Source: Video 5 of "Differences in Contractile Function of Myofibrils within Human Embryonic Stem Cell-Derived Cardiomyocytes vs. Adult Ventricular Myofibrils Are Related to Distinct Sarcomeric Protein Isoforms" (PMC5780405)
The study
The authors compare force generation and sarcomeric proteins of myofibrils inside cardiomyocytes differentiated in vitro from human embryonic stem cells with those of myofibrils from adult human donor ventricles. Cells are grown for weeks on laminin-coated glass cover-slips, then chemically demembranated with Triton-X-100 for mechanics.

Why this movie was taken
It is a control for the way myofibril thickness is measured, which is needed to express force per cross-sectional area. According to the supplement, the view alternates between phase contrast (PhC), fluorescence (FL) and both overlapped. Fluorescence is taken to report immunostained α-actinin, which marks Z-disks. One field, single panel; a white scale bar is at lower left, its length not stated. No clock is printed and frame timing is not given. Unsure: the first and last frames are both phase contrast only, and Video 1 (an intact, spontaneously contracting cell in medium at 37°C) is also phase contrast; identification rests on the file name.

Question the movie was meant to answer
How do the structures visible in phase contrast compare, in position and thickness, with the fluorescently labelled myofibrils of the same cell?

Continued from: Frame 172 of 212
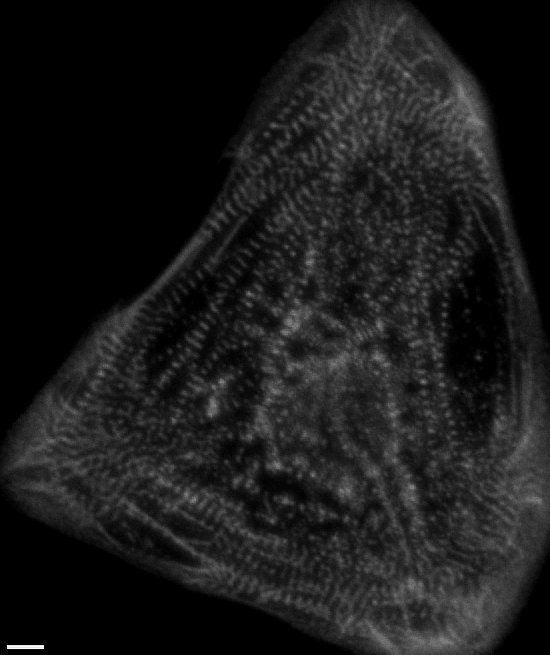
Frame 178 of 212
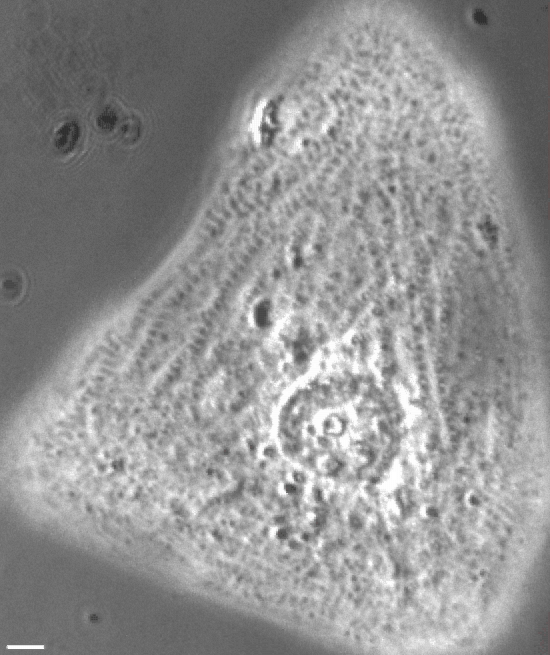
The cardiomyocyte neither contracts nor rearranges: phase contrast fades in over α-actinin within a few frames, and the nucleus, granules and ladders reappear in their earlier places. That is a change of view, not activity.

The overlap tests thickness through cancellation. Along the lower margin, the wide Z-disk bars and nearby smooth cables largely dissolve into grey texture, although earlier phase contrast showed dark strands there. If α-actinin were much narrower than the dense strand, dark edges should remain; if much wider, bright fringes should show. Neither is obvious, so the widths probably agree roughly, but the result depends on how strongly the two signals are blended.

Inside the concave margin, smooth bright lines flank some ladders where α-actinin alone was mostly dark. They are probably phase halo or thinner cytoplasm rather than actin cables, so including them would overestimate myofibril thickness and underestimate force per area.

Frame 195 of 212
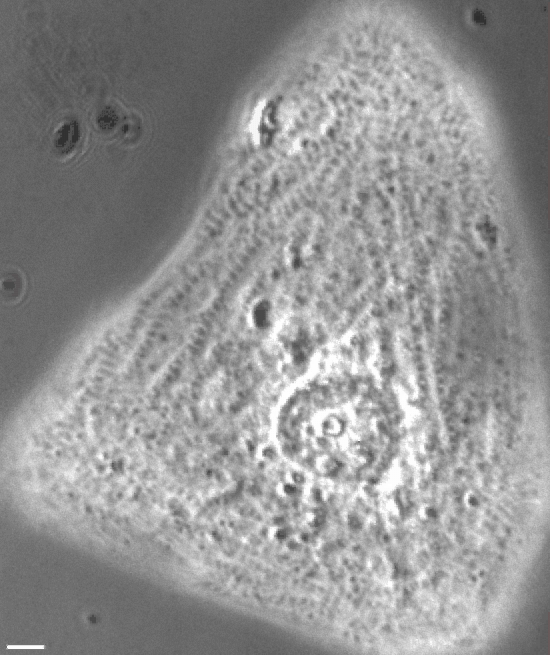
The cardiomyocyte shows no contraction or remodelling while the overlap holds steady: the nucleus, granules and Z-disk ladders keep their places, and the ladder spacing does not change. This again suits a fixed or relaxed demembranated cell and cannot separate the two.

The ladders inside the concave margin do show a limit of the overlap for measuring thickness. Their dark segments, probably dense myofibril between Z-disks, have readable side edges. The α-actinin bars between them merge into the bright flanking lines, so it is hard to see where each Z-disk ends sideways. Z-disk width is therefore better measured in α-actinin alone, and strand width in phase contrast alone.

Faint beading also persists along the lower margin, so the cancellation I described there is incomplete. It supports a match in position more strongly than a match in width.

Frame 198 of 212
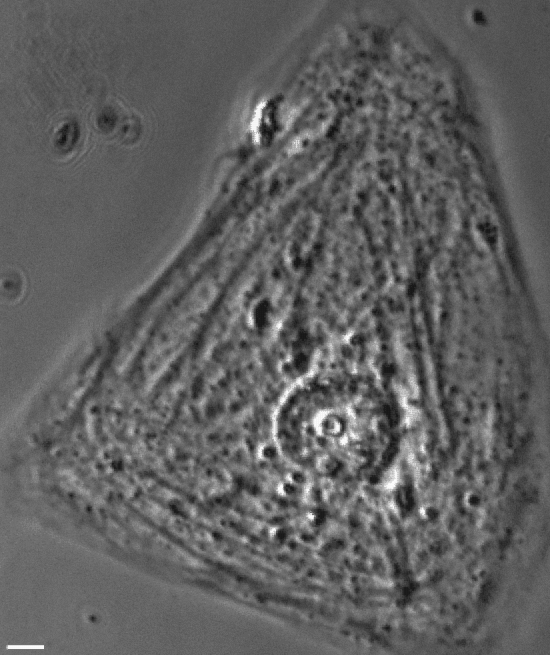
The cardiomyocyte neither contracts nor rearranges; α-actinin fluorescence drops out within about a frame, and its strands, nucleus and granules stay in place under phase contrast alone. The ladders inside the concave margin become continuous dark strands again, repeating the match in position without testing it independently.

Removing the label does settle one point about their edges. The bright lines flanking these myofibrils remain, so they are not mainly α-actinin cables, which supports my earlier reading of halo or thinner cytoplasm that should be left out of strand width.

Along the lower margin, where α-actinin showed wide Z-disk bars, several slender dark strands now run side by side toward the corner. That leans toward thin myofibrils held in register rather than one thick myofibril, although some strands may be stress fibres and halo can sharpen the gaps. Measuring the whole band as one myofibril could therefore overestimate its thickness.

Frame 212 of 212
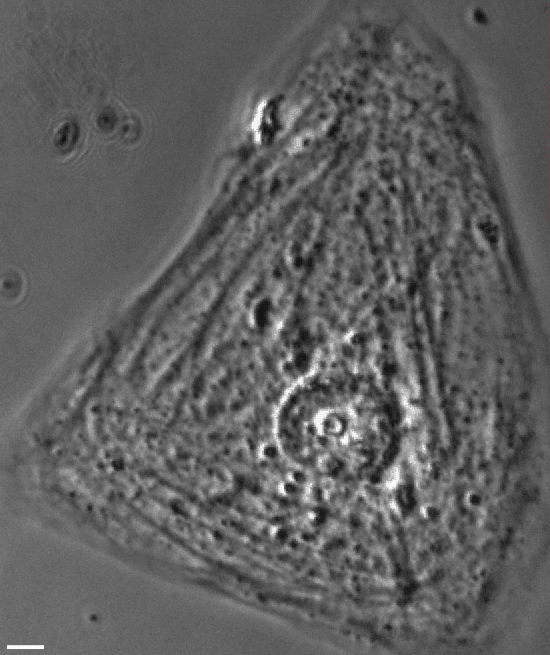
The cardiomyocyte ends the movie as it began: in phase contrast alone its strands, nucleus and granules keep their arrangement, and the slight jitter is shared with spots on the glass. No strand shortens. The α-actinin views settle the doubt about which video this is in favour of the stained control, but not whether the cell is fixed: a stained, demembranated cell still moves in the study's Video 2, so this one may simply be relaxed.

Over the whole movie, many phase-dense strands share their paths with rows of Z-disks, so dense protein and sarcomeres coincide well in position where myofibrils are separate, apart from a constant sideways offset of about a fifth of a Z-disk spacing. On four separate stretches, α-actinin spans roughly 0.75–1.05 times the width of the dark strand. The positional match is weakest around the nucleus, widths are ambiguous where neighbours lie in register, and phase contrast alone cannot reliably exclude stress fibres. Errors matter because cross-section scales with the square of thickness if a myofibril is roughly round: a 10% overestimate of width would lower the calculated force per area by about 17%.

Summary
This stem-cell-derived cardiomyocyte spreads between its corners and carries a branching network of myofibrils between them. In a working myofibril, myosin pulls on actin that α-actinin anchors at the Z-disks, and force grows with the amount of contractile material side by side, so thickness matters.

The cell neither contracted nor remodelled; the changes were in how it was viewed. No clock is given, so times are frame numbers. Phase contrast alone (1–9, 47–63, 112–128, 198–212) shows nearly continuous dense strands, the nucleus and granules. α-Actinin alone (18–35, 78–96, 145–172) shows that many strands carry regular Z-disks, while some edge cables stay smooth. The overlaps (40, 74, 101, 130–141, 178–195) place Z-disks on the strand paths. Around the nucleus, Z-disks are mostly small and crowded among organelles; near the margins and corners many are wider or aligned sideways. The frames are successive exposures, and relative movement within the cell in the α-actinin views stays below about a fiftieth of a Z-disk spacing. That stillness suits a fixed cell or a demembranated cell kept relaxed; in the study's Video 2 a stained, demembranated cell still moves, so staining alone does not show fixation.

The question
The movie answers this for position and roughly for thickness. Position is clear: inside the concave margin, dark strands (frames 1, 47) become Z-disk ladders on the same paths (74, 101, 145). Beside the nucleus, two dense lines match two slender Z-disk rows (63, 78). The dark strands sit about a fifth of a Z-disk spacing to one side of the α-actinin, in the same direction across the cell, probably because of shading in phase contrast.

On four separate stretches of myofibril, α-actinin spans about 0.75–1.05 times the width of the dark strand, so the widths are similar but not shown to be equal. Halo obscures strand edges, blur widens small Z-disks, and in the overlap Z-disk ends merge with bright flanks (195). The positional match is weakest around the nucleus, and width is ambiguous where aligned neighbours form wide bands (145, 198). Phase contrast carries only a faint beading, slightly darker at Z-disks, on separate strands, so smooth α-actinin cables can look like myofibrils in it. Width profiles across many strands and several cells would be needed to establish equal thickness.

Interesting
1. Smooth α-actinin cables lie along margins and border pockets with few Z-disks; one concave-margin path changes from ladder to cable (130, 145). It could be myofibril assembly from muscle stress fibres, as seen in other human cardiomyocytes (PMC6307863), or two overlapping bundles. The pattern is clear; its meaning is uncertain. Test by staining non-muscle and cardiac myosin, and by following tagged α-actinin live.

2. Z-disks of neighbouring myofibrils align into wavy bands near the corners, where rows converge (18, 145). Tension at adhesions could promote register, as could desmin anchored to Z-disks by plectin, which aligns myofibrils in skeletal muscle (PMC10177080). I am confident of the alignment, not the cause. Test with desmin and vinculin staining, desmin depletion and softer substrates.

3. Many Z-disks around the nucleus are dots, whereas those near margins are often bars (145, 172). Myofibrils may be thinner or less mature there, or tilted and out of focus in a thicker region. I am moderately sure of the pattern. Confocal stacks or serial electron microscopy could separate these explanations.

